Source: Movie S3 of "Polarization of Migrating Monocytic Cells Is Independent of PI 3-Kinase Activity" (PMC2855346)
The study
The authors use THP-1 cells, a human monocytic line, stably expressing the α2A-adrenoceptor, a receptor the cells normally lack. They release an attractant from a micropipette and film the cells by confocal time-lapse to study receptors and signalling during migration.

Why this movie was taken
To follow PIP3, the lipid product of PI 3-kinase, in live cells. Cells carry PH-PKB-mCherry, a red probe that binds PIP3, and the receptor tagged with YFP and CFP (α2AAR-YFP/CFP). They sit on glass coated with poly-lysine and Matrigel; the pipette dispenses 300 nM UK 14'304, the receptor's agonist. No inhibitor is mentioned. Labelled views: PH (red, probe), YFP (yellow, receptor), Phase (DIC image) and Ratio (false colour, red divided by yellow). The first frame is PH and the last is Ratio, so the views seem to play one after another, probably repeating the same sequence; their exact order is unsure. Frames 5 s apart, 63× magnification. No clock, scale bar or colour key is visible in the two frames checked.

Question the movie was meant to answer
Where in the cell is the PIP3 probe over time, and how does this relate to cell shape and movement?

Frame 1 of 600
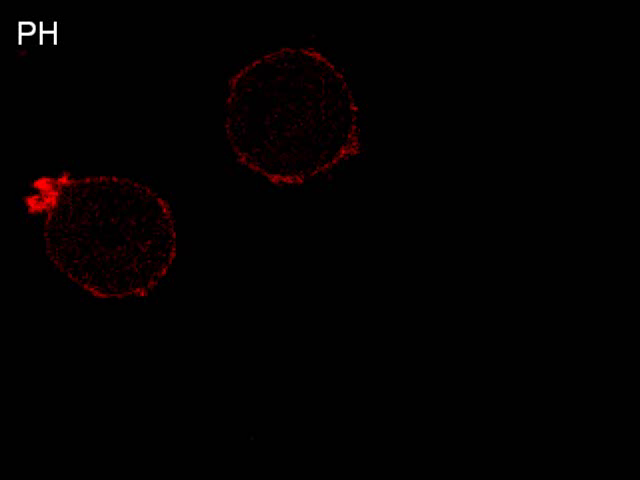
These THP-1 monocytic cells have been given the α2A-adrenoceptor so that its agonist, UK 14'304, can act as an attractant. The receptor normally couples to Gi, and in other leukocytes the Gβγ released from Gi activates PI 3-kinase γ, which turns PIP2 in the plasma membrane into PIP3. PIP3 recruits proteins with PH domains and promotes Rac-driven actin assembly, while phosphatases such as PTEN and SHIP remove it. PH-PKB-mCherry binds PIP3 (and also PI(3,4)P2), so its position reports where PI 3-kinase signalling outpaces breakdown. The experiment asks whether that place matches the cell's protrusions and its direction of travel.

At the start, both cells have rounded bodies, with probe in a thin rim at the membrane and little in the cytoplasm. One cell is already polarised: its probe is concentrated in a small, ragged protrusion at one pole, probably a ruffle or young pseudopod. Its neighbour has only faint patches around its edge and no dominant front. The protrusion's brightness could mean local PIP3, but folded membrane packed into one optical section would also look bright; dividing by the receptor's YFP signal, a membrane reference, should help separate these. The pipette is not visible here, so whether the protrusion faces the agonist is unknown.

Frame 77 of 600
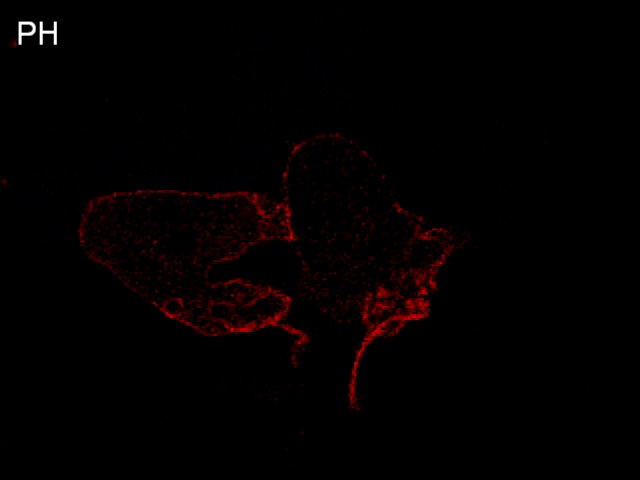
Both cells have repolarised and begun to crawl the same way over about two and a half minutes. The ragged protrusion that made one cell look already polarised was transient: it shrank away within the first half minute, and that cell built a new front on nearly the opposite side. For the first half the cells mainly tested thin ruffles while their bodies moved little; then they elongated and their smooth, faintly labelled rears advanced. This shared direction suggests they are reading an agonist gradient, though the pipette remains unseen.

PH-PKB-mCherry is strongest in the ruffles and thin sheets at the fronts, consistent with PIP3 supporting Rac-driven actin assembly there. However, a thin sheet stacks two membranes within the optical resolution, so it would look brighter anyway. Strips that look detached are probably sheets leaving the focal plane. The trailing cell has touched its neighbour with one extension and now has a forked front, its second lobe advancing separately, so two fronts coexist.

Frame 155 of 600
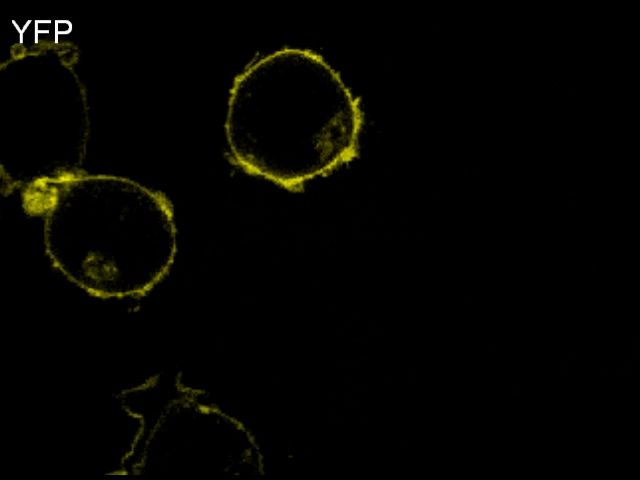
The cells keep crawling the same way, each with one dominant, ruffling front. The trailing cell resolves its fork: the extension touching its neighbour withdraws while the second lobe takes over and slides along the neighbour's flank. The rears keep advancing, but their probe rims fade, leaving PH-PKB-mCherry mainly in the fronts; bleaching or focus drift could contribute to the fading. Probe-lined rings within the fronts are probably PIP3-rich macropinocytic cups or vesicles, though ruffles cut in cross-section would also look like rings. A third ruffling cell enters ahead.

The receptor view then apparently replays the early scene, so the rounded cells have not reverted. The early protrusion is also among the receptor's brightest sites, which supports folded membrane as part of the explanation for its strong probe signal. Elsewhere the receptor lines the whole cell edge, with small internal patches, probably Golgi or endosomes. Additional cells at the edge of the field probably carry receptor but little probe.

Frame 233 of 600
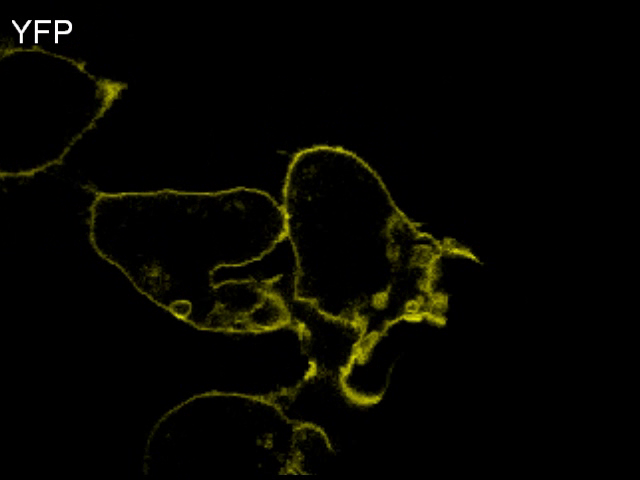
The receptor replay shows the α2A-adrenoceptor staying around the whole cell while polarity develops. It still lines the smooth rears: in the leading cell, the rear receptor signal drops by only about a fifth over these two and a half minutes, while the PH-PKB rim there loses about two-thirds. This suggests that front-rear asymmetry arises downstream of receptor placement, probably through local Gi and PI 3-kinase signalling, as in other chemotactic cells whose receptors stay nearly uniform. Receptor signal is also strong in ruffles and thin sheets, so stacked membrane contributes to the probe's brightness there; only the ratio can show the excess.

The trailing cell loses its early protrusion, ruffles on the opposite side, then elongates, pulls away from the cell behind except for a thin strand, and forks against its neighbour. The two edge cells also shift their ruffling toward this side, strengthening the case for a shared gradient. Receptor-lined rings inside the fronts show that plasma membrane is folding or being internalised, consistent with macropinocytosis, though ruffles in cross-section remain possible.

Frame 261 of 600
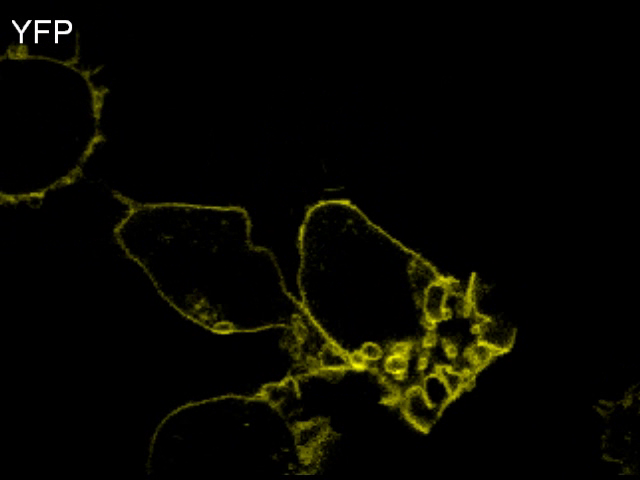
The leading cell is repeatedly throwing out curved membrane sheets at its front and folding them back, so surface membrane and its α2A-adrenoceptor pile up there in loops. Each broad sheet collapses within roughly 10 to 20 seconds and another replaces it. One large receptor-lined ring outlasts this turnover, persisting for about the last half minute, and a ring in the trailing cell moves along with its body throughout. This favours macropinosomes over sectioned ruffles for these two, though deep cups open outside the section are possible; many others are short-lived or ambiguous.

The smooth rears keep their receptor rim while advancing, again placing polarity downstream of receptor distribution. The trailing cell's fork resolves as in the probe sequence: the lobe touching the neighbour retracts and the other slides along its flank, probably by outcompeting it for polarity machinery. The upper edge cell loses its pointed front and rounds up, with small projections along its edge, so its contribution to the shared-gradient argument weakens.

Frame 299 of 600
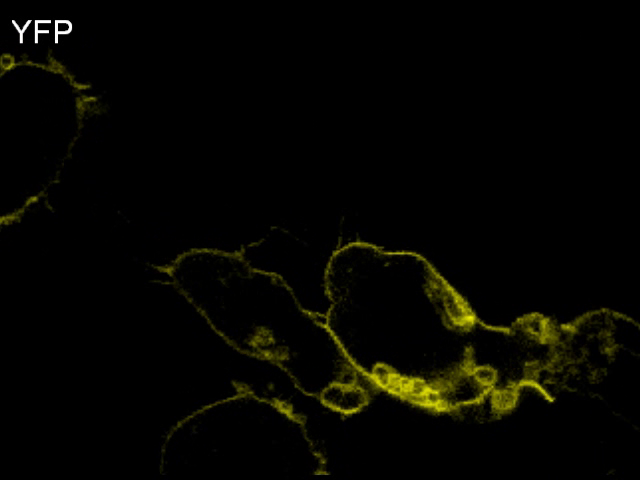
The leading cell consolidates its broad front into one forward lobe over about 75 seconds. Its side ruffles withdraw, and a smooth-edged lobe extends and comes up against the cell entering ahead, though this section cannot show whether they touch. Probably Rac-driven actin assembly has become focused there while the losing lobe is pulled in.

As that lobe collapses, its chain of receptor-lined rings is gathered into a row along the flank. The large ring on the opposite flank persists throughout but narrows, strengthening the macropinosome reading. In macrophages, macropinosomes shrink as they lose ions and fluid [PMC9203271], but compression or a deep infold could look similar. Taking up membrane this way would carry the α2A-adrenoceptor inside.

The trailing cell narrows and its rear advances, leaving thin strands that are probably retraction fibres. A thin link still joins it to its neighbour. Both rears keep receptor rims, so polarity still does not require receptor loss there; the trailing cell's rim dims by about half, which may reflect bleaching or focus.

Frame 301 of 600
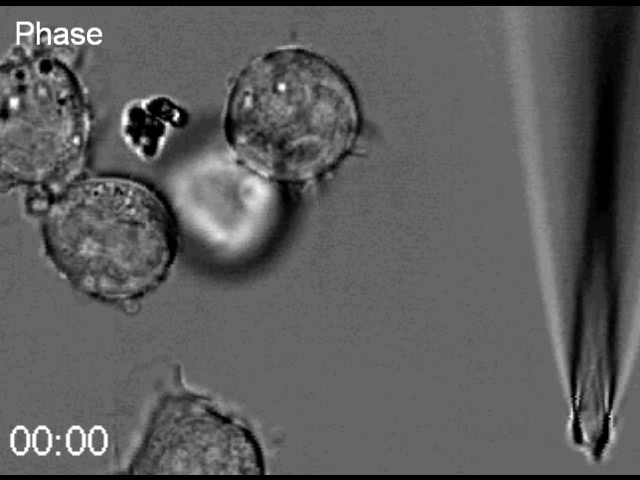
The cells have not rounded up again: the transmitted-light view restarts the experiment at 00:00, showing their unpolarised starting state and, for the first time, the agonist source. The pipette tip lies beyond both main cells, and the earlier views show them crawling toward it, so directed migration up a UK 14'304 gradient is now much better supported. The cell entering ahead also ended up close to the tip's position.

The trailing cell's early probe- and receptor-rich protrusion matches a small knobbly extension touching the cell behind, on the side away from the pipette. Its later replacement by a front on the opposite side therefore looks like reorientation toward the agonist, probably through renewed Gi and PI 3-kinase signalling on that side. Contact with the neighbour may have sustained the first protrusion.

A blurred, rounded cell between the two sits above the focal plane, probably poorly attached, so confocal sections could miss it.

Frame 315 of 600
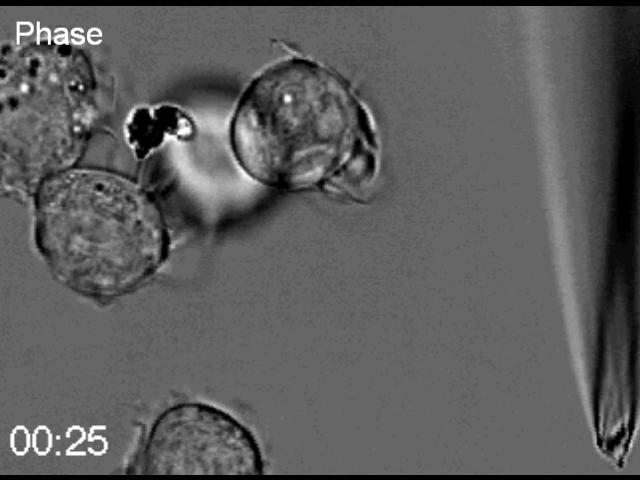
The cells break symmetry before they travel: within 25 seconds they begin ruffling on the pipette-facing side while their bodies stay round and almost in place. The leading cell's few small projections there grow into a broad, folded sheet hugging that side. The trailing cell loses its knobbly extension against the cell behind as fine processes and thin sheets appear on its opposite side. The separate edge cell pulls in its spiky far-side projections and becomes smoother.

This speed fits Gi and PI 3-kinase signalling, which in other leukocytes rapidly polarises PIP3 toward the attractant, through Gβγ and Ras acting on PI 3-kinase γ [PMC4739120], and promotes Rac-driven actin assembly. This view cannot show PIP3, however, and when agonist release began is unknown. The leading cell's folded sheet confirms that membrane stacking could brighten the probe there.

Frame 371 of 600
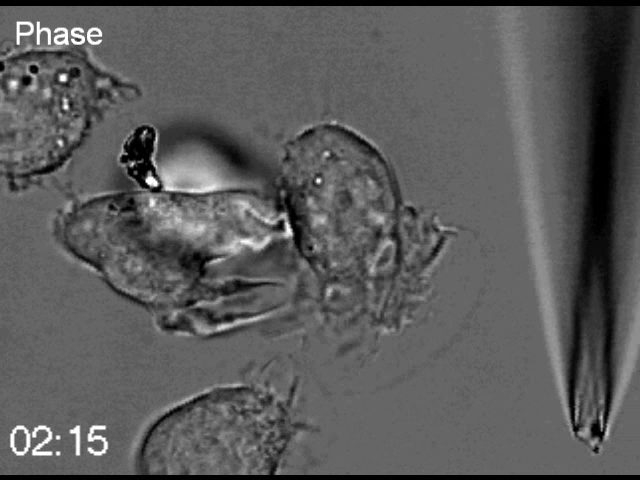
The cells turn polarity into locomotion: each builds a front toward the agonist, and the main bodies follow. The leading cell spreads its thin lamella first: a faint arc already lies beyond its ruffles by about 00:45, while its body is still round. From about 01:00 the arc widens and the rear and body advance toward the pipette. The tip itself swings away until about 00:50 and returns by about 01:20, so the front is laid down while the source is slightly farther off. The lower edge cell also shifts its ruffles to that side, strengthening the shared-gradient case.

The trailing cell extends one lobe past the blurred cell to its neighbour by about 01:20 while a second grows separately. By 02:15 its body has stretched into the fork, leaving the cell behind, though its rear has barely advanced. Probably Rac-driven actin assembly extends the fronts before myosin contraction brings up the rear.

The continuous lamella supports the idea that "detached" probe strips were ruffles on a sheet the confocal section largely missed. Oval compartments at the leading cell's front base fit macropinosomes, though folds remain possible.

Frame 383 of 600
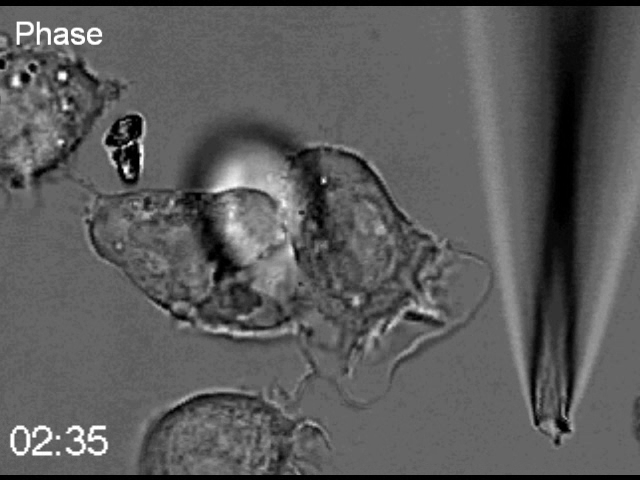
The trailing cell now brings up its rear, completing the crawling step that its fronts began. In about 20 seconds its tail moves clearly away from the cell behind, leaving a thin strand between them, while its body shortens. Its pointed lobe against the neighbour draws back and is rounded by 02:35, as the other keeps its hold along the neighbour's lower flank, resolving the fork. Probably myosin II contraction and loss of rear adhesion drive the retraction, while Rac-driven actin assembly sustains the winning front.

The leading cell gathers its projections into fewer, coarser folds. Its lamella acquires a distinct, scalloped margin, confirming a continuous sheet beyond the ruffles; the edge may be thickening or lifting, although refocusing could also sharpen it. The blurred cell moves forward with the pair, so it is probably attached to them rather than to the glass.

The pipette also shifts nearer, so narrowing distance to its tip overstates migration.

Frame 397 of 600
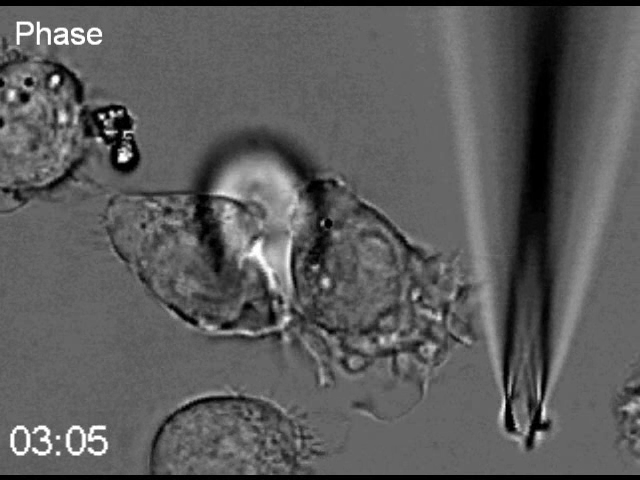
The leading cell is cycling its front: its broad lamella folds back into ruffles, and a new sheet then starts. The scalloped margin thickens and draws in by 02:45, making lifting or folding more likely than refocusing. Most of the sheet has collapsed into a tangle of folds by 02:55, probably as adhesion failed and actin flow carried the edge rearward. A faint arc reappears below the folds by 03:05, and the body and nucleus shift toward the pipette tip, so losing one sheet does not stop migration. Round compartments among the folds support macropinocytosis from collapsing ruffles, although closure is not visible.

The trailing cell's rear keeps advancing while its front hardly gains ground against its neighbour, making it more compact. A strand still tethers it to the cell behind.

That cell withdraws its pointed front and rounds up, while a nearby particle cluster is drawn to its edge, probably by fine processes. The lower cell replaces its looped ruffles with short spikes.

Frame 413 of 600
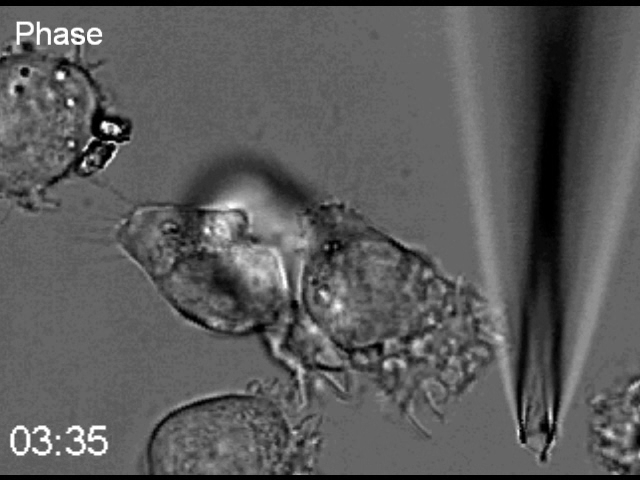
The cells are now converging on the agonist from opposite sides. The ruffling cell beyond the pipette moves back toward its tip while the main pair advances from the other side and the lower cell stays almost in place. Drift of the whole field cannot explain this, so it strengthens the case for chemotaxis up the UK 14'304 gradient.

The leading cell's new sheet folds up by about 03:15. Ruffles then rebuild closer to the pipette, and the body follows even though the tip shifts slightly away.

The trailing cell's lobe beside the blurred cell draws back, while thin, forked sheets emerge under its neighbour's lower flank, probably giving it a route around the obstacle. Its bulk gathers behind this front and its rear tapers, trailing fine retraction fibres, consistent with myosin-driven contraction against lingering adhesions. The strand to the cell behind persists.

That cell's edge advances until the particle cluster lies against it. This could precede phagocytosis, but no engulfment is visible. The lower cell's spikes give way to curled ruffles.

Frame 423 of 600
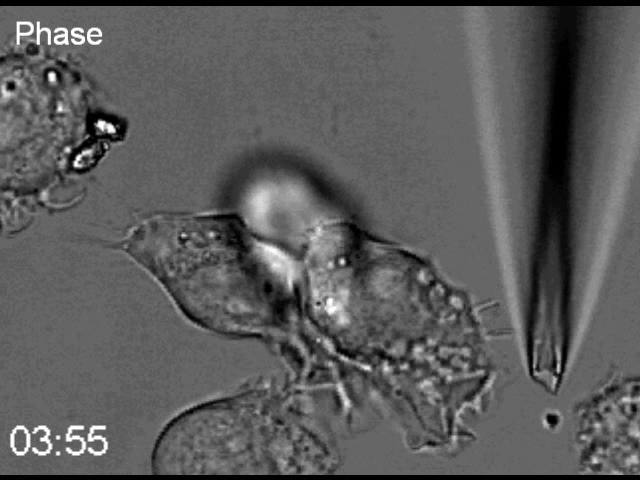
The pair keeps advancing, but the leading cell is redistributing its front rather than pushing out evenly. Its ruffles facing the pipette shaft draw in, leaving two fine spikes that may be retraction fibres, while a broad, angular sheet spreads beside them by 03:55. Its body follows by a small step. The tip shifts back over the same period, so the gradient may be turning faster than the front can respond.

The trailing cell's route around its neighbour strengthens: its forked sheets lengthen under the neighbour's flank, while its upper lobe merges into the body. The tether to the cell behind is no longer visible, and fine fibres now trail from the tapered rear, so contraction probably broke or detached it, though it could have left focus.

The cell behind moves slightly back with its particles attached, favouring binding, but they remain outside. The lower cell's ruffles now meet or overlap the trailing cell's sheets, so contact could redirect both fronts.

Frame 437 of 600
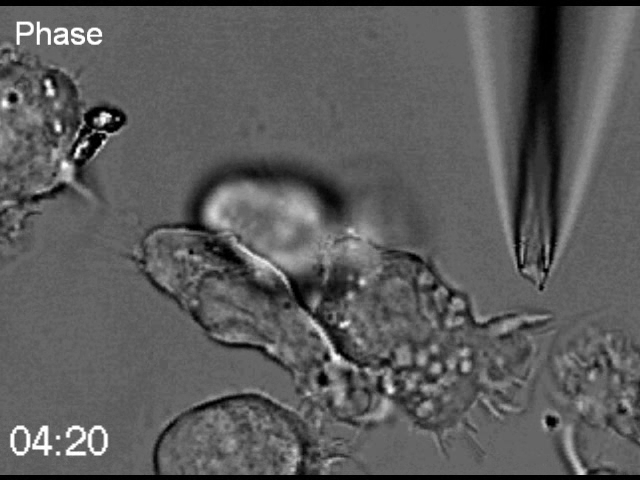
The leading cell is re-aiming its front, keeping pace with the moving agonist source. After the pipette is drawn back, mostly by 04:05, the two spikes facing it give way to a pointed process that lengthens toward the new tip position, while the angular sheet aimed at the old one withdraws, leaving fine fibres. Probably PI 3-kinase and Rac activity shift to the newly stimulated side, although contact with the approaching cell could also contribute. That cell moves in the same direction behind a thin lamella, supporting a shared response. Round compartments behind the leading cell's front become clearer and apparently larger, fitting macropinosomes.

The trailing cell pours its body along its neighbour's flank, and its forked sheets condense into a compact, ruffling front. Its rear hardly advances, so it lengthens.

The cell behind extends a process toward that rear, with faint strands between them, so the tether may have only left focus. The blurred cell stretches rearward, weakening the idea that the pair carries it. The lower cell draws in its ruffles.

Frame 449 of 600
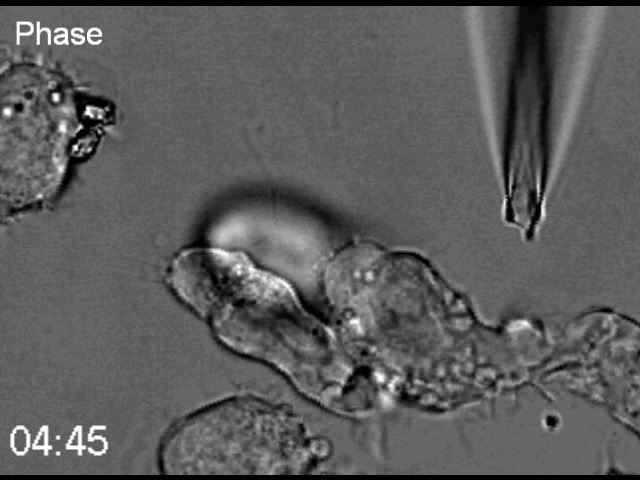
The leading cell has extended its front into contact, or near-contact, with the cell coming from beyond the pipette. Its pointed process broadens into a sheet by about 04:30, then compacts into a rounded lobe, while fine processes from the two cells meet or cross. The tip draws farther back, yet this front does not follow it, so the neighbour now probably influences its direction, weakening the simple re-aiming explanation. Its round compartments become less distinct, but focus seems to change too, so this need not mean shrinkage.

The trailing cell now brings up its rear, probably by myosin-driven contraction, while its ruffles tighten into a smoother-edged front around a round, dark space. That could be a macropinocytic cup or a gap against its neighbour. The blurred cell hardly advances as this body slides past it, further evidence against being carried.

The cell behind withdraws its process toward the pair and pulls its particles flat against its edge, supporting binding, still without visible engulfment. The lower cell's ruffling shrinks to a small, bleb-like bulge.

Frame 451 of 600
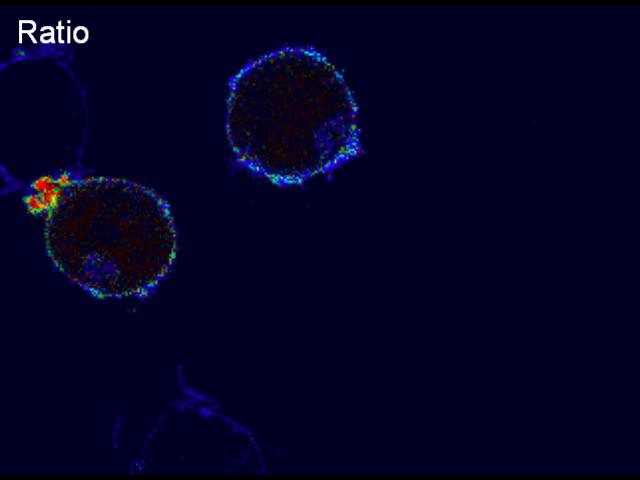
The cells have not rounded up again: the ratio view replays the unpolarised start, now comparing PH-PKB with the receptor as a membrane reference. The trailing cell's protrusion against the cell behind has by far the highest apparent ratio, assuming the warm end of the unlabelled scale is high. Stacked membrane alone should raise both signals together, so local PIP3 enrichment is now the better explanation, although cytosolic probe inside the protrusion could add to the ratio. This PIP3 lies away from the pipette, suggesting that contact or spontaneous PI 3-kinase activity, rather than the agonist gradient, set the first front.

The leading cell has only modest, patchy enrichment around its edge, and its small pipette-facing folds are mostly low, so folding need not mean much PIP3. Both cells' internal patches are also low, fitting receptor-bearing Golgi or endosomes with little probe. The edge cells' uniformly low ratios support little probe expression, so they cannot report PIP3.

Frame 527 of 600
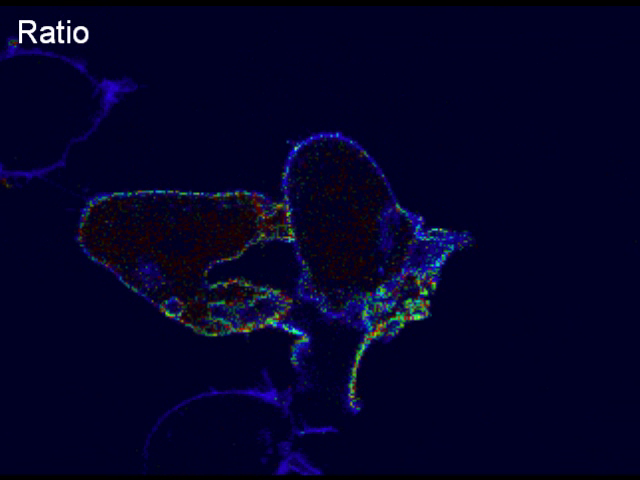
The cells move PIP3 signalling into their new fronts, but unevenly. The trailing cell's high-ratio protrusion has mostly gone within about 25 seconds, leaving brief enrichment along the adjacent rim, while intermediate-ratio ruffles arise on the agonist-facing side. PI 3-kinase activity probably falls at the old site, with phosphatases removing residual PIP3. Its later lobes carry high-ratio patches, including one where the first meets its neighbour, though thin-lobe cytosol and overlapping membranes could contribute.

The leading cell's rear-rim ratio falls by about half while several ruffles and sheet edges stay higher. Focus or uniform bleaching would not create that difference, so front-biased PIP3 is better supported. Its cytoplasmic probe also drops by about half, however, so capture of free probe by the ruffles may help empty the rear rim. Other sheets remain low, and the trailing cell's rear keeps a moderate rim, so neither protrusion nor rear advance tracks PIP3 strictly.

Rings differ too. The leading cell's internal ring has a low ratio and could be a macropinosome that has lost PIP3, or an endosome, whereas a ring forming at the base of the trailing cell's second lobe carries clear probe. Ruffles on the probe-poor edge cells stay low, arguing against receptor bleed-through.

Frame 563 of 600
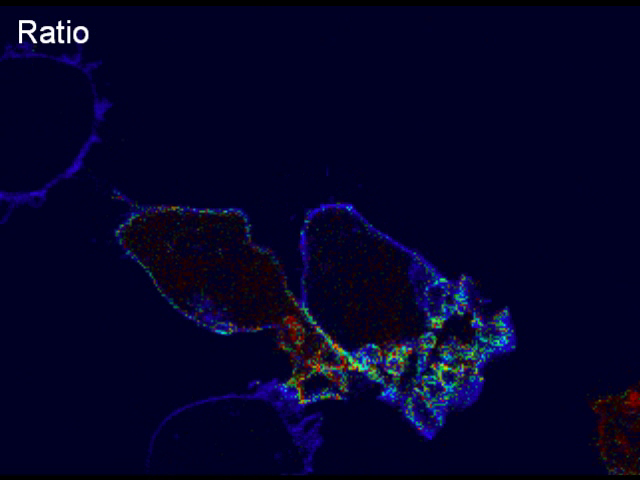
The trailing cell resolves its fork as PIP3 signalling shifts to the winning front. Its upper lobe retracts from the neighbour first, leaving a patch of high PH-PKB/receptor ratio at the rim that soon fades. The lower lobe meanwhile becomes a high-ratio process along the neighbour's flank and spreads into forked sheets meeting the lower cell's ruffles. Local PI 3-kinase activity probably helps sustain the winner, although cytosolic probe filling the lobe could exaggerate its signal.

The leading cell curls and folds in its long, thin sheet, then expands a convoluted front while its rear rim stays low. High-ratio patches come and go within this front, fitting short-lived PIP3. A large ring there is enriched for about 20 to 30 seconds, then drops to a lower ratio while its receptor lining persists. In macrophages PI 3-kinase activity likewise builds up in ruffles and rises again after closure [PMC8355319], so this fits a macropinocytic cup or young macropinosome losing its PIP3, though closure is not visible.

The newly entering cell has a high ratio over most of its visible part, probably reflecting more probe relative to receptor, so ratios are best compared within each cell.

